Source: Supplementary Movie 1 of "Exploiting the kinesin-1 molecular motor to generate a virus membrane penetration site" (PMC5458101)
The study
The authors ask how SV40, a non-enveloped virus, crosses the endoplasmic reticulum (ER) membrane, and test whether microtubule motors take part. During infection, some ER membrane proteins, including BAP31, gather into puncta called foci, where virus enters the cytosol.

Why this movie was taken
It is the live view of a 'split kinesin-1' experiment. Cells (CV-1 monkey cells in the related assays; line not restated for the movie) express GFP-BAP31 (grey signal), a motor-less kinesin-1 tail (FKBP-mCherry-KIF5 DN) and a separate kinesin-1 motor domain (FRB-tagged). The rapamycin analogue 'rapa' joins tail to motor. Rapa was added 16 h after infection (MOI 20). The caption does not name the condition; it appears to be this one, not the control lacking the motor domain. Single panel, 100x objective, 488 nm, one frame every 5 min; the printed clock gives time after rapa, 0 to 65 min. No scale bar is visible. Coloured arrowheads, added by the authors, mark BAP31-positive foci they followed.

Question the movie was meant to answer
What, if anything, happens to the number, size and position of BAP31 foci over time after rapa is added?

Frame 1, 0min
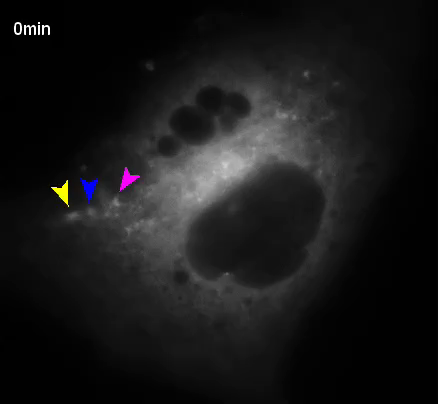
BAP31 is a multi-pass ER membrane protein, so GFP-BAP31 outlines the ER of this infected cell: the membrane is densest beside the nucleus and thins toward the periphery, while the nuclear interior excludes it. In other work, SV40 travels from the cell surface to the ER, is partly remodelled by chaperones there, and gathers membrane proteins such as BAP31 into foci, from which it enters the cytosol on its way to the nucleus (PMC6832212). Kinesin-1 normally walks toward microtubule plus ends, mostly outward, and can pull on ER membrane. Its motor-less tail should compete with the endogenous motor for cargo; rapa should couple that tail to a motor domain and restore pulling. The experiment asks whether regained force reorganises the foci.

At 16 h after infection, as rapa is added, BAP31 is only weakly clustered. Small, dim puncta are scattered through the ER, and the three followed foci lie separately in an arm of ER extending away from the nucleus. This fits assembly stalled before large foci form, although one time point cannot show that, and neither virus nor kinesin is visible. The large round compartments excluding BAP31 are probably vacuoles, but the virus is not clearly their cause: SV40 vacuolates CV-1 cells mainly at 60 to 72 h at a similar dose, or within hours only at far higher doses (PMC4807364).

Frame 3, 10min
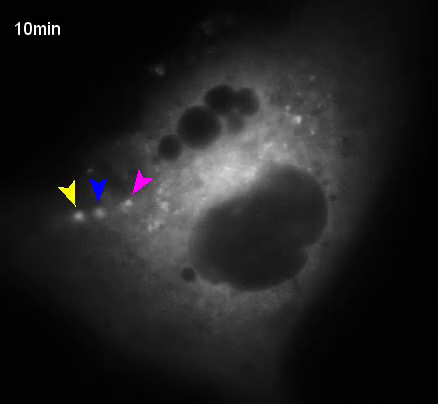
Within 10 min of adding rapa, BAP31 appears to be condensing locally, from loose patches of membrane into more compact foci. The outer two followed foci stand out better from the surrounding ER; the innermost, which began among a mesh of fine puncta, gains little contrast but is now a discrete spot. Puncta nearer the nucleus have also drawn into clumps. The foci are not yet merging: they remain separate and their spacing is slightly wider, because the innermost shifts farthest inward, a little beyond the vacuoles' drift. Most of the outer two's displacement is shared with the vacuoles and so reflects movement of the whole cell.

Rapa-type dimerisers usually act within minutes, so early pulling by rejoined kinesin-1 is plausible. An unloaded kinesin-1 could cross a cell in this time, so the small movements suggest that the foci are held back by the ER network, or that BAP31 is being gathered over short distances. The GFP signal also rises by about a third across the whole cell, and the first frames are coarsely compressed, so display, compression or a focus shift, rather than biology, could account for some of the sharpening.

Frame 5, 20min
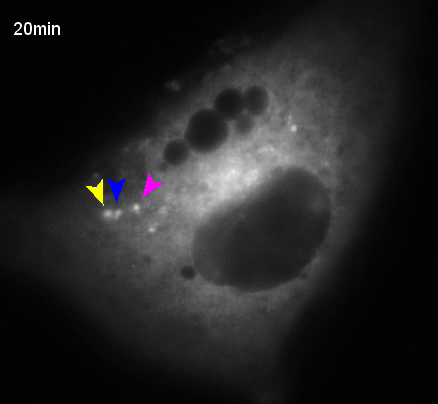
The foci are now being drawn together, the first movement here that clearly exceeds the drift of the whole cell. The outermost focus travels farthest inward, the middle one less, and the innermost only keeps pace with the neighbouring vacuoles, so both gaps shrink steadily. The outermost dims and blurs at 15 min and is sharp again by 20 min, probably a brief excursion out of focus rather than loss of BAP31. The outer two nearly touch but remain two distinct spots, so they have not fused. A faint punctum beside this arm moves only with the vacuoles, which argues against simple retraction of the arm. Nearer the nucleus, a loose clump of BAP31 has become a compact spot, though some other puncta have faded, perhaps by leaving focus.

This fits regained kinesin-1 pulling on focus-bearing ER, but the inward direction is unexpected if microtubule plus ends point outward. Locally mixed microtubules or tension in the ER network could explain it. In other SV40 work, large foci lie with the central, acetylated microtubules that kinesin-1 prefers, and dynein was reported unimportant for forming foci (PMC7019765), so opposing dynein is a weaker explanation. The outermost focus gains only about a fifth of the nucleus's length in 10 min, far slower than free kinesin walking, so the foci are probably dragged through, or along with, connected membrane.

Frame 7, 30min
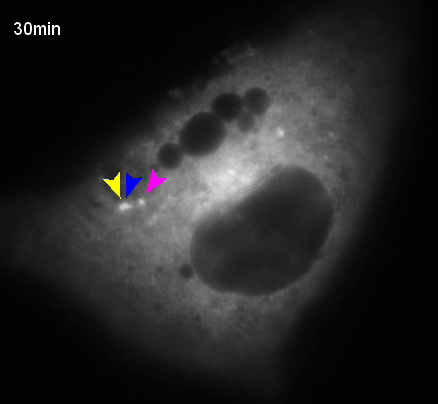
The outer two BAP31 foci now coalesce. They touch by 25 min, and by 30 min they form one bright, elongated body that can no longer be cleanly resolved as two. The uneven shape suggests the membrane patches are joined or tightly packed but not yet rounded into one focus; light microscopy cannot tell which. The innermost focus also moves inward at first, then stalls while the pair behind it keeps coming, so that gap narrows but stays open.

Whole-cell drift cannot explain this, because the neighbouring vacuoles shift slightly the opposite way. On the far side of the vacuole chain, two small puncta also gather into one compact spot that moves toward the cell centre, so convergence is not confined to one arm. The smaller punctum nearest the trio smears and fades, by dispersal or by leaving focus.

Rejoined kinesin-1 probably supplies force to bring virus-associated ER patches together, but without the control cell, spontaneous encounters or dynein remain possible.

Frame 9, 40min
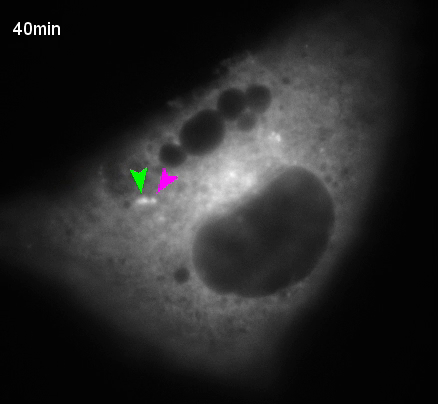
The paired foci now behave as a single BAP31 assembly, which catches up with the innermost focus until the two touch. By 35 min the pair has tightened into one brighter, rounder body, supporting coalescence. It moves inward about twice as far as the innermost focus, and most of the narrowing of the gap happens in those 5 min. Both then advance together, and by 40 min they form a short bar with a slight constriction: in contact, but not yet one focus. The pair's tightening partly reverses: its rear draws out again and its peak above the surrounding ER falls by about 30%, so the first two foci are not yet stably rounded into one, although a focus shift could contribute.

The vacuoles and nucleus barely move, so the foci are being carried through the cell, still toward the nucleus. Shared motion after near-contact suggests they are tethered through the same ER membrane or pulled along the same track; the bar's stretched shape fits tension, probably from motors.

Beyond the vacuoles, the spot I described as gathered separates into two or more puncta while drifting inward. That earlier convergence was therefore clustering, not stable fusion, and it shows that proximity alone does not guarantee merging.

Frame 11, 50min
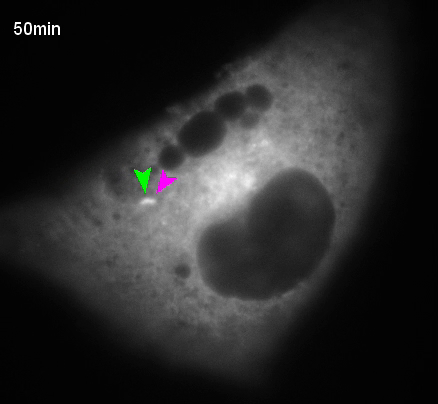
The three followed BAP31 foci now appear to become one assembly. The rear of the bar keeps moving inward while its leading end hardly advances, so the bar shortens by roughly a quarter. Two lobes remain at 45 min, but by 50 min only a smooth, slightly curved body is resolved. Travel has nearly stopped while compaction continues, so much of the earlier length probably reflected foci lying end to end, rather than the tension I suggested. The leading end may be anchored in the ER while motors or membrane flow bring up the rest, but blurring could hide a remaining gap.

Beyond the vacuoles, the separated puncta drift toward the dense ER beside the nucleus, then fade, by dispersal or by leaving focus. They do not join the main focus, so consolidation is local.

The nucleus indents more deeply next to that dense ER, mostly after 45 min, perhaps because cytoskeletal forces centre there; a link to kinesin-1 is unproven.

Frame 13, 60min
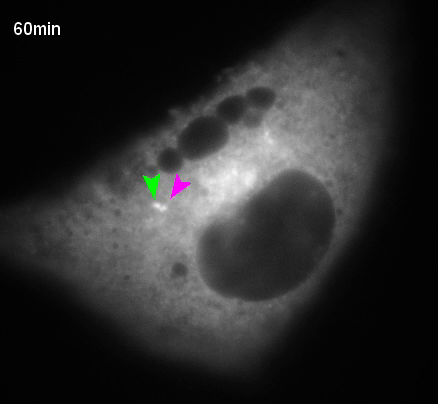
The consolidated BAP31 assembly starts moving inward again, so the pause at 50 min was temporary. Between 50 and 60 min it covers roughly a tenth of the nucleus's length, in similar steps each 5 min, while the nucleus and nearby vacuoles barely shift. It travels as a unit and turns, so that its leading end tilts toward the nucleus. That weakens my suggestion of a firm anchor in the ER; intermittent motor pulling against membrane drag fits better, with kinesin-1 or dynein both possible.

By 60 min the body is kinked, with at least two bright lobes. The smooth outline at 50 min was therefore not proof of full fusion: the foci probably remain tethered, partly distinct membrane domains, although sharper focus may be revealing them.

The largest vacuole elongates, then the one at the far end of the chain flattens, perhaps under local cytoskeletal stress. The nuclear notch becomes hazier, so its earlier deepening may partly reflect focus.

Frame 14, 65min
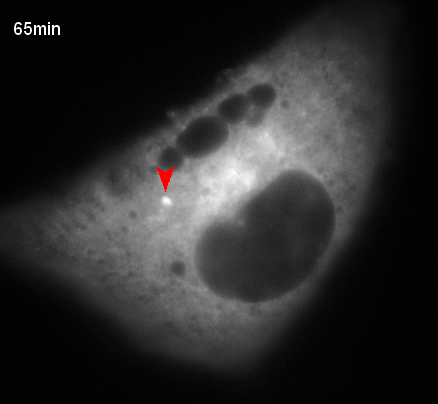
The BAP31 assembly now compacts into a single focus, the strongest sign so far that the three original foci have become one. The kinked, multi-lobed body loses about a third of its length, and no separate lobes are resolved. Its peak rises only slightly above the surrounding ER and its total excess signal does not increase, so it is packing the same patches closer, not visibly gathering more BAP31. Rotation toward end-on or sharper focus could contribute, and membrane fusion is not proven. The focus also moves by about 7% of the nucleus's length, exceeding the slight vacuole drift and heading toward the dense ER beside the nucleus. Transport and compaction therefore now coincide, consistent with continued motor pulling.

The nuclear notch is crisp and deep again, so its haziness at 60 min was mostly focus and the indentation is probably real.

Over 65 min, then, three foci became one more central focus. It is no wider than the outermost focus already was at 10 to 20 min, and stands out less against the now brighter ER, so the movie shows fewer foci here rather than a clearly larger one. Rejoined kinesin-1 probably drives the coalescence, which is how SV40 is proposed to build a mature exit site from smaller foci (PMC6832212), but neither motor nor virus is visible, and the no-motor control is needed.

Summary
GFP-BAP31 marks a continuous ER membrane in which SV40 infection gathers BAP31 into foci, known from other work as sites of virus entry into the cytosol. Rapa is meant to rejoin a motor-less kinesin-1 tail to its motor domain and so restore pulling on the ER. At 0 min, the three followed foci are dim and separate in an arm of ER. By 10 min they look more compact but have not converged. By 20 min they draw together, the outermost travelling farthest inward. The outer two coalesce between 25 and 35 min, stretch again, and meet the innermost at 40 min. The joined body shortens by 50 min, looks lobed again at 60 min, and forms one compact focus at 65 min. It moves in steps with pauses, probably because motors pull against membrane drag. Partial separations suggest tethered membrane domains that pack together gradually. Motors, microtubules and virus are not visible.

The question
After rapa, three followed BAP31 foci become one, closer to the nucleus. Frames at 0, 20, 40, 50 and 65 min show this. The outermost focus moves inward by about two-thirds of the nucleus's length and the innermost by about a third, far more than the vacuoles drift. Growth is not clearly shown: the final focus is brighter on screen than any focus at 0 min, but GFP brightens across the whole cell. It is no wider, and no stronger above the local ER, than the outermost focus was at 10 to 20 min, and it holds less excess signal than the three together did. Blur in the early foci, display scaling or loss of BAP31 to the surrounding ER could explain that. Several other prominent puncta fade, but some may have left focus and fainter bright points persist, so the total count is uncertain.

The movie clearly answers what happens to the number and position of these three foci, but not to their size, and only partly answers for the whole cell. It does not show that kinesin-1 is responsible: this is one cell, its condition is inferred, and there is no pre-rapa baseline or no-motor control. A review does describe kinesin-1 force coalescing small SV40 foci into a large one (PMC6832212).

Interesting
First, the foci move inward, although kinesin-1 usually walks outward. Mixed microtubule polarity or ER tension could explain this. Large SV40 foci are reported to lie with central, acetylated microtubules, and dynein was reported unimportant for forming them (PMC7019765), though it could still move them. I am confident of the direction, not the cause. Imaging growing plus ends with labelled EB1 alongside foci, and acutely inhibiting dynein, would test it.

Second, the nucleus acquires a deep notch facing the dense perinuclear ER, mostly after 45 min, while two small clefts on its opposite side are smoothed out by about 20 min. Centrosome-based microtubule forces could push there. The notch is probably real, but the clefts may have left focus, and any link to rapa is speculative. Three-dimensional imaging with centrosome and lamin markers, in cells with and without the motor domain, would test it.

Third, GFP-BAP31 signal rises by about three-quarters across the cell, most strongly in parts of the peripheral ER, while some puncta outside the trio fade. Small foci may dissolve and release BAP31, but the regions that exclude it brighten too, so display scaling, focus or continued expression is the simpler explanation. Photoconvertible BAP31, calibrated intensities and z-stacks would distinguish these.

